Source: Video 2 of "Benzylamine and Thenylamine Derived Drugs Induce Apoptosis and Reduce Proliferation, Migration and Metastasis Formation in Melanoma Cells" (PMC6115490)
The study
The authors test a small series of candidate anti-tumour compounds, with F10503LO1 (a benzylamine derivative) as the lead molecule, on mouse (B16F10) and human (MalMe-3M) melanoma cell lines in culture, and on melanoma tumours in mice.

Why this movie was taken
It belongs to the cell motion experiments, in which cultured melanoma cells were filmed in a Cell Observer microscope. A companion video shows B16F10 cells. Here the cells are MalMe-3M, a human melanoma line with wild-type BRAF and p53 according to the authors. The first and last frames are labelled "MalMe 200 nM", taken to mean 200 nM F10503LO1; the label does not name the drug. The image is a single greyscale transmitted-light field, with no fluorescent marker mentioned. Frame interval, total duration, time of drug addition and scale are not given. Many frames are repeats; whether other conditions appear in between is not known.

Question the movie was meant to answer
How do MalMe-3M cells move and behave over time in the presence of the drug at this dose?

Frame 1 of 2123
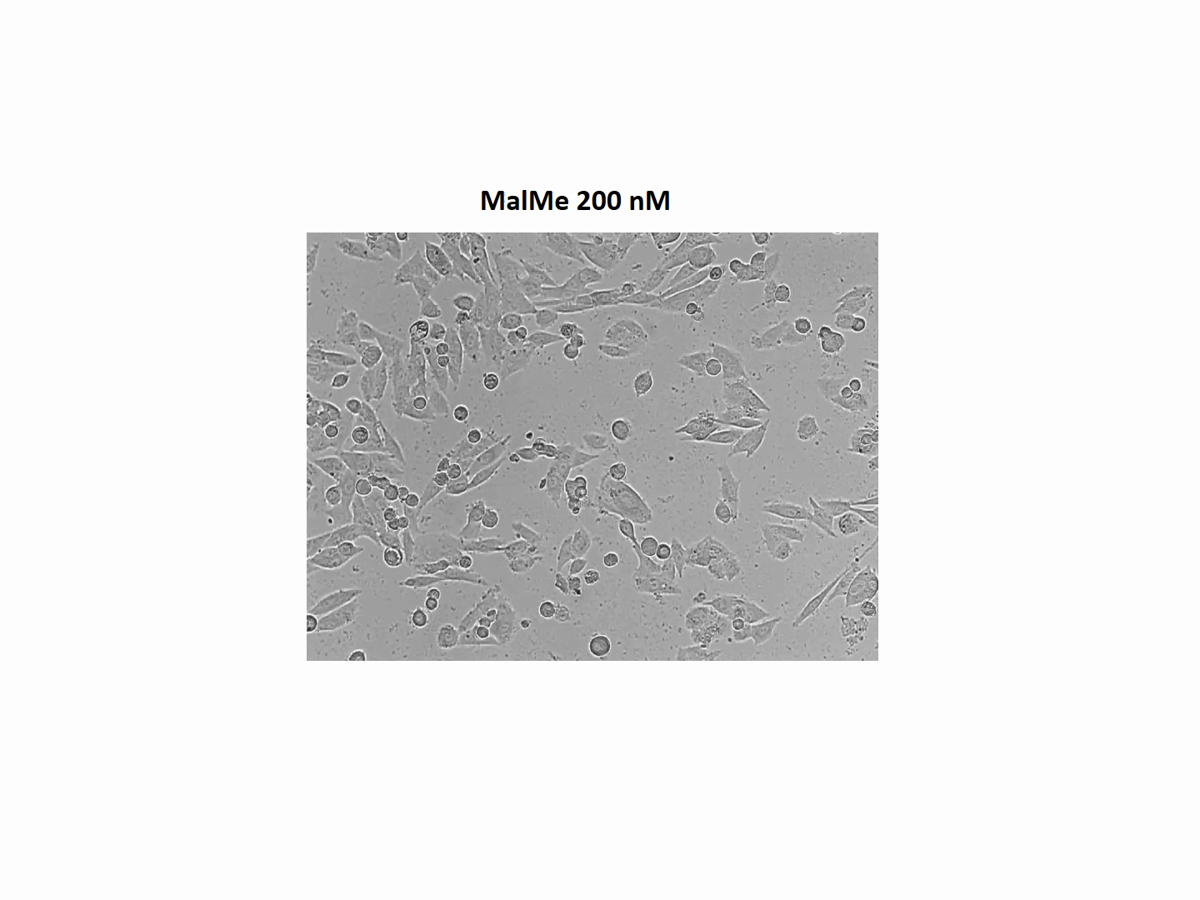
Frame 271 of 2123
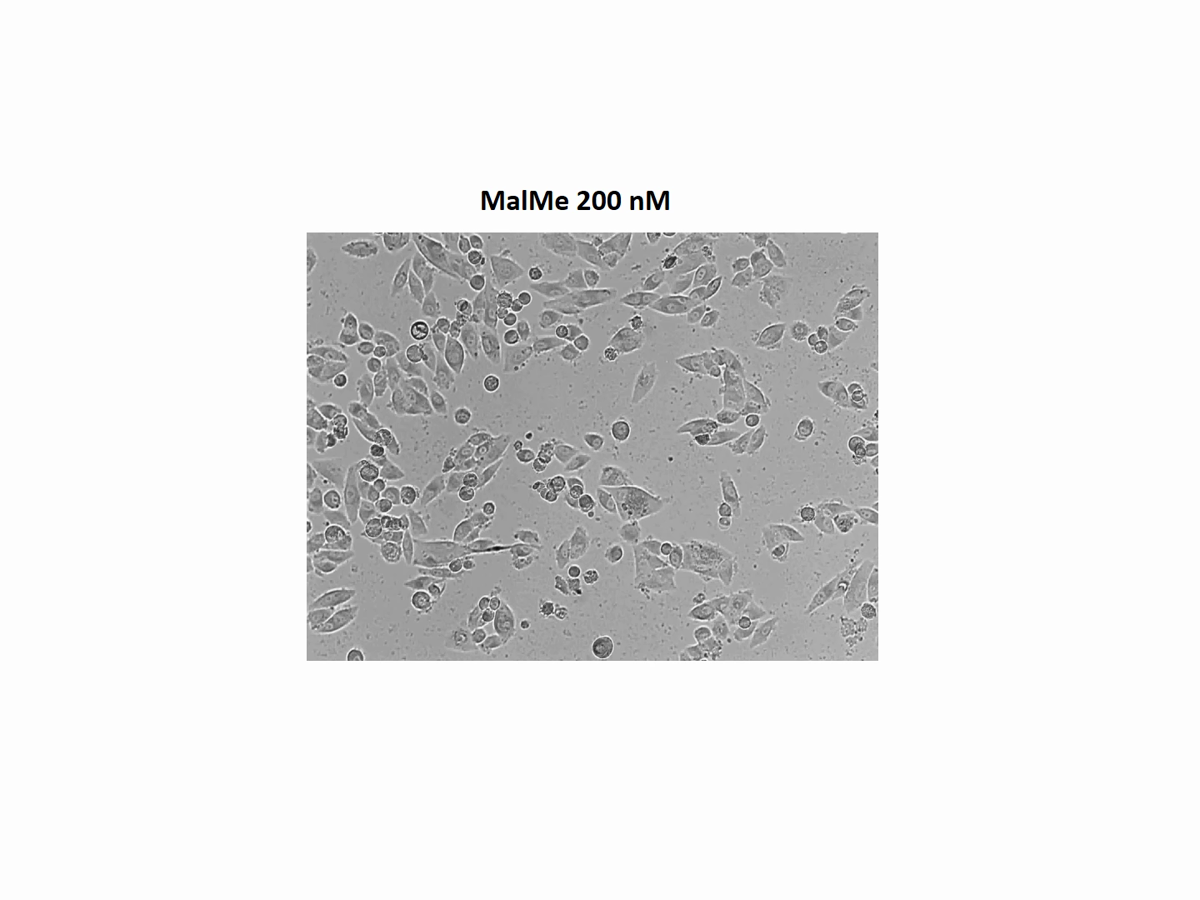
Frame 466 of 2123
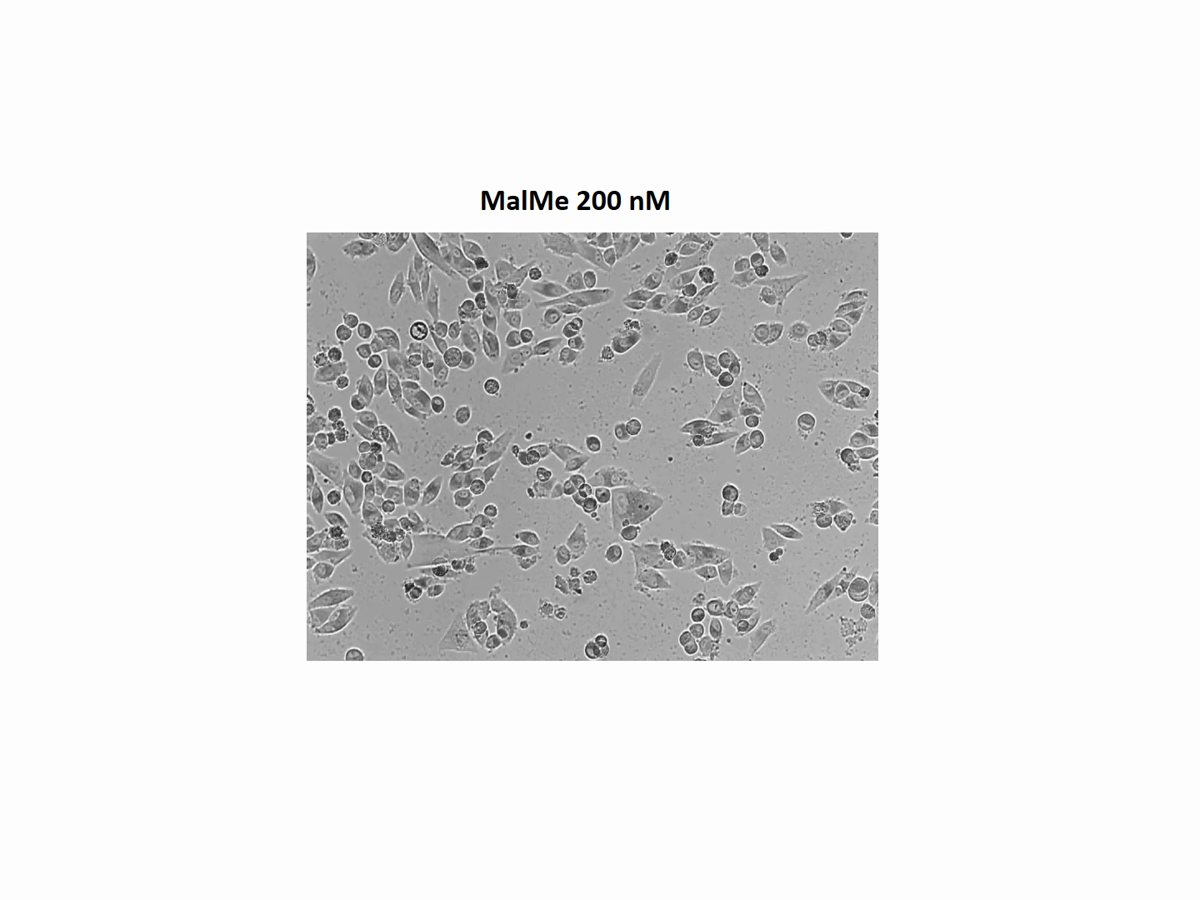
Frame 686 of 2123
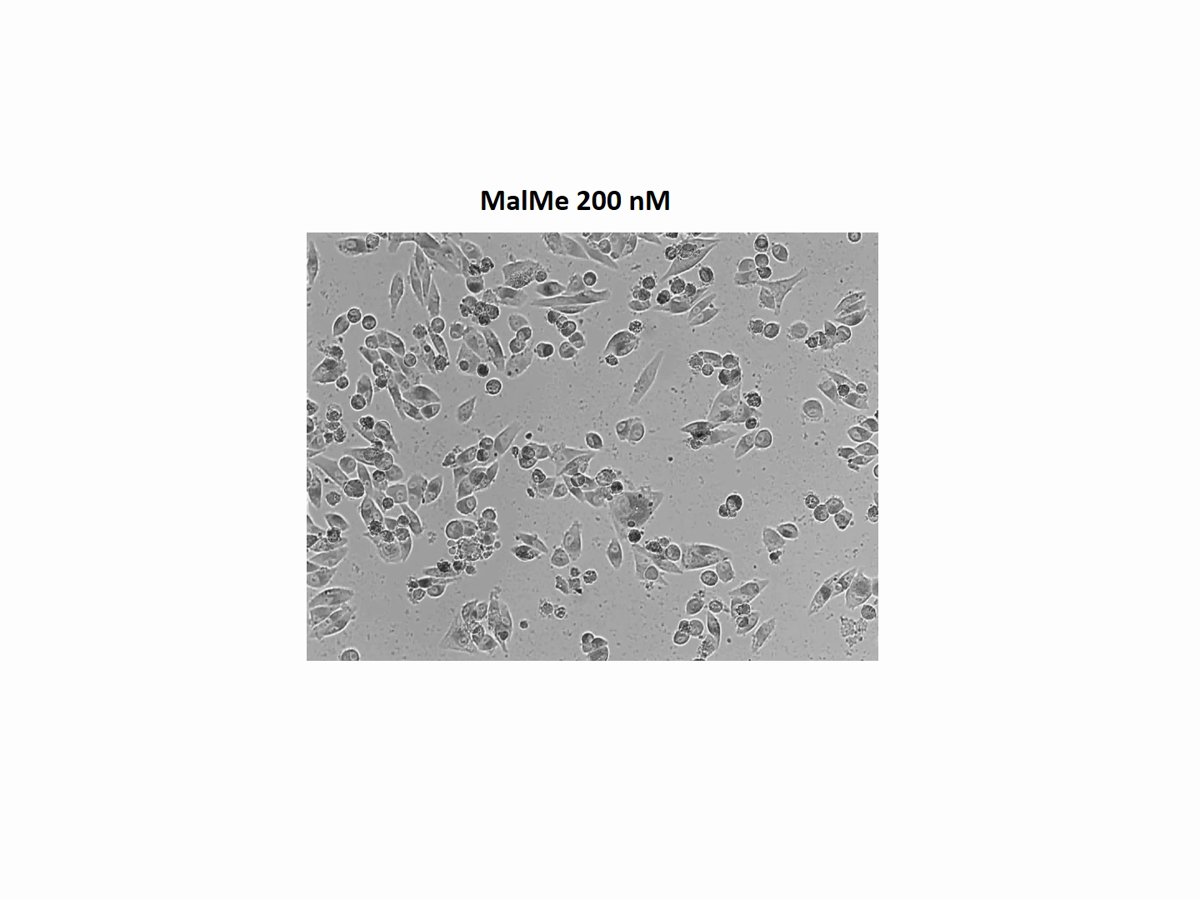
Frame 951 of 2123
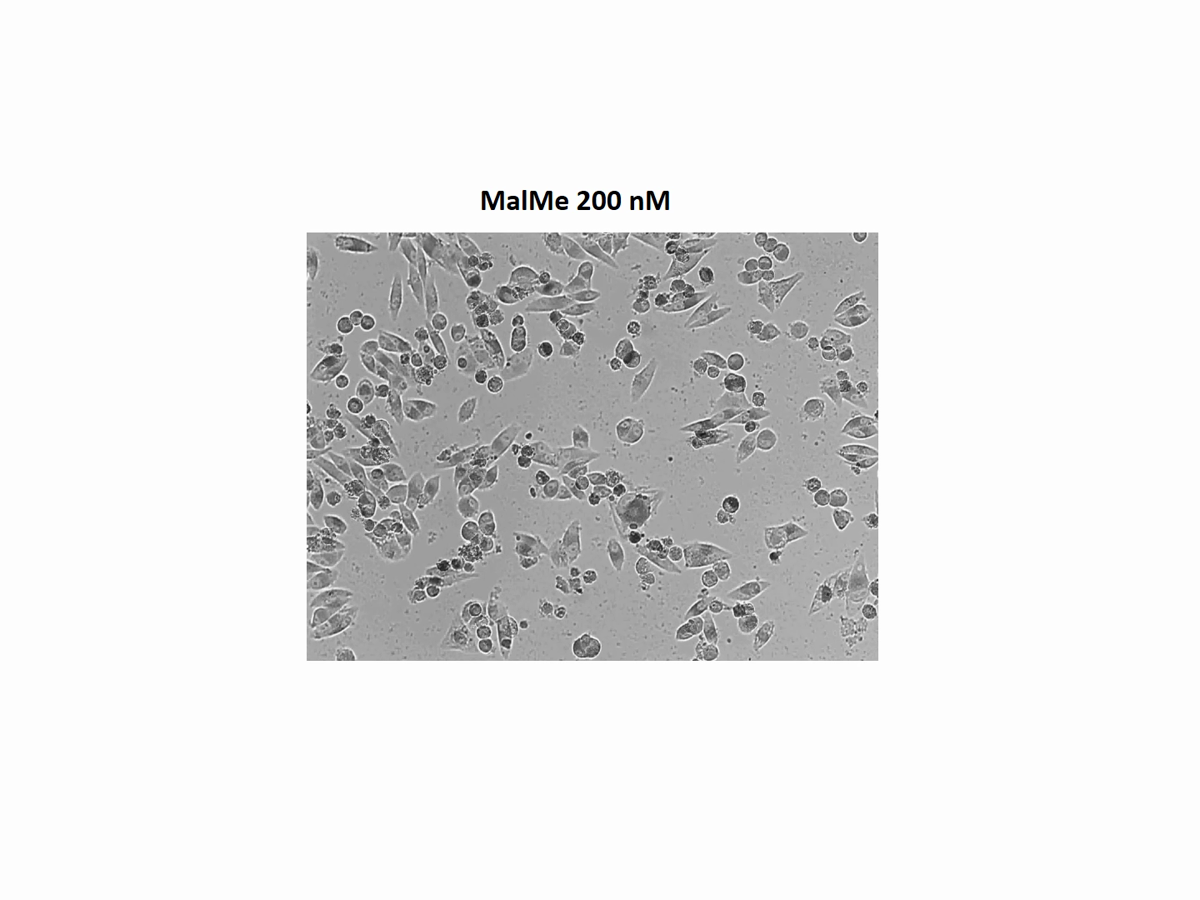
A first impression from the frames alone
Rounding changes its usual outcome: early balls often cleave, later balls mostly do not. The notes record several cleavages between about frames 70 and 445 and only one further probable division, near frame 1120. Yet rounding goes on to the end and most late balls show no cleavage or respreading. Round shape may therefore report mitosis early and failing adhesion, arrest or death later. The shift could be a delayed drug effect, depletion of cycling cells, or culture ageing. Crowding may also hide late divisions.

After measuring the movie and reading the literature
Early round cells sometimes split; later ones rarely
In one film of human melanoma cells labelled 200 nM, 4 of 17 scored cells that rounded up before frame 260 split in two, against none of 63 that rounded later, most of which simply stayed round; with no untreated film of these cells, the cause is untested.

Two tests this claim needs could not be run: there is no untreated MalMe-3M film and no mitotic marker. The full fine-step annotation was also left incomplete. What follows describes one field.

Cells round up to divide, or because they are losing their grip or dying. The claim was that in this film the outcome of rounding changes with time. It does for splitting, but less strongly and earlier than stated. It is not shown for death.

The film holds 279 distinct images with negligible drift. Early on, some spread cells become pale, smooth balls, hold for about ten images and split; some daughters flatten again, though at least one product darkened and fragmented. I counted at least six such cleavages between about frames 110 and 280. I then scored a random, shuffled sample of 134 rounding events before looking up their times. Of 80 scoreable events, 4 of 17 cleaved before frame 260, 0 of 19 from 260 to 500 and 0 of 44 later. Splitting at 260, a boundary chosen afterwards, gives p=0.0015; splitting at 500 gives p=0.037.

Other results pull against a simple story. Respreading stayed at one event per period. Most later balls, 41 of 63, just stayed round; scored death was 3 of 17 early and 15 of 44 late, no clear change, although dark balls rose from none to about 21 per image. Pale smooth balls fell and then crept back late. Blinding was imperfect because late cells look darker, crowding made many late events unscoreable, and my automatic search missed a visible division and left 174 of 225 candidates unviewed. In the scored sample the late cleaving fraction is below about 5%, but a few late divisions may exist.

The simplest reading is that cells in or near mitosis finished and few others entered. Mitosis, arrest and drug cause are all inferred. The companion film is B16F10; there ball counts about double at 500 nM and rise modestly in vehicle and at 100 nM, but its panels are short and play in sequence, so it is no control for division.

The paper uses the film for motion, and Figure 3B plots B16F10 alone. The nearest opened study finds early residual mitoses, at about 3.5 hours, and mostly interphase death in cisplatin-treated carcinoma cells. This is a small instance of a familiar response. Its practical message is that a round cell in this film cannot be read as dividing or dying without following it.

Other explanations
1. Late divisions hidden by crowding or sampling (0.2 as the full explanation). For: unscoreable or duplicate events were 7 of 24 in the first bin but up to 15 of 24 in the 1300-1700 bin; 174 of 225 candidates were not viewed. Against: many late balls are isolated and none of those viewed cleaved. One late compound ball at the bottom edge separated at about frame 1185 after long persistence; I judge it not a standard mitosis, and it may or may not be the reader's probable division near 1120.
2. Culture stress from illumination, temperature or medium (0.25). For: no MalMe vehicle film; many round cells already at frame 1. Against: B16F10 vehicle rounds only modestly (34 to 43), but over far fewer images.
3. Mitotic arrest, with late balls stuck in mitosis (0.15). For: 41 of 63 later balls simply stayed round, and pale smooth balls creep up to 1.6 per image late on. Against: many late balls show dark caps, granules or blebs.
4. Depletion of a few cycling cells or chance in a slow line (0.2). For: only at least six cleavages. Against: the same rate would give about 40 in the remaining 243 images, and coarse late sheets showed none that were clear; those sheets step 5-12 images and do not cover every quadrant to the end.

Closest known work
Nearest opened: PMC5029634 (passages read), time-lapse of UM-SCC-38 cells in cisplatin. Same: most deaths occur in interphase without mitotic entry, and cells that still divide enter mitosis early, about 3.5 h. Differs: other drug and cell line, every cell followed, controls present. What is left as new is only that a similar early-only pattern of cleavage is seen in one MalMe-3M film labelled 200 nM.
PMC6115490 (opened): same film and drug; population endpoints and motion only.
PMC3006339 and PMC6303304 (abstracts only, not opened): slippage versus death in mitotic arrest; single-cell timing of division and apoptosis after chemotherapy.

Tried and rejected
The first cleavage finder and large-ball filter used radii that were too large and found no real mitoses; discarded. The second finder missed a division visible near frame 141, so it served only as a source of candidates and its negatives do not count as a census. Pale-smooth-ball counts missed about half of the known dividing balls. A side-by-side dose comparison in Video_1 was rejected because its panels play in sequence. Checks returned no pictures, so 174 candidates and the reader's probable division near frame 1120 were not examined at fine time steps. A claim that later balls switch to death was dropped: scored death was 3/17 early and 15/44 late.

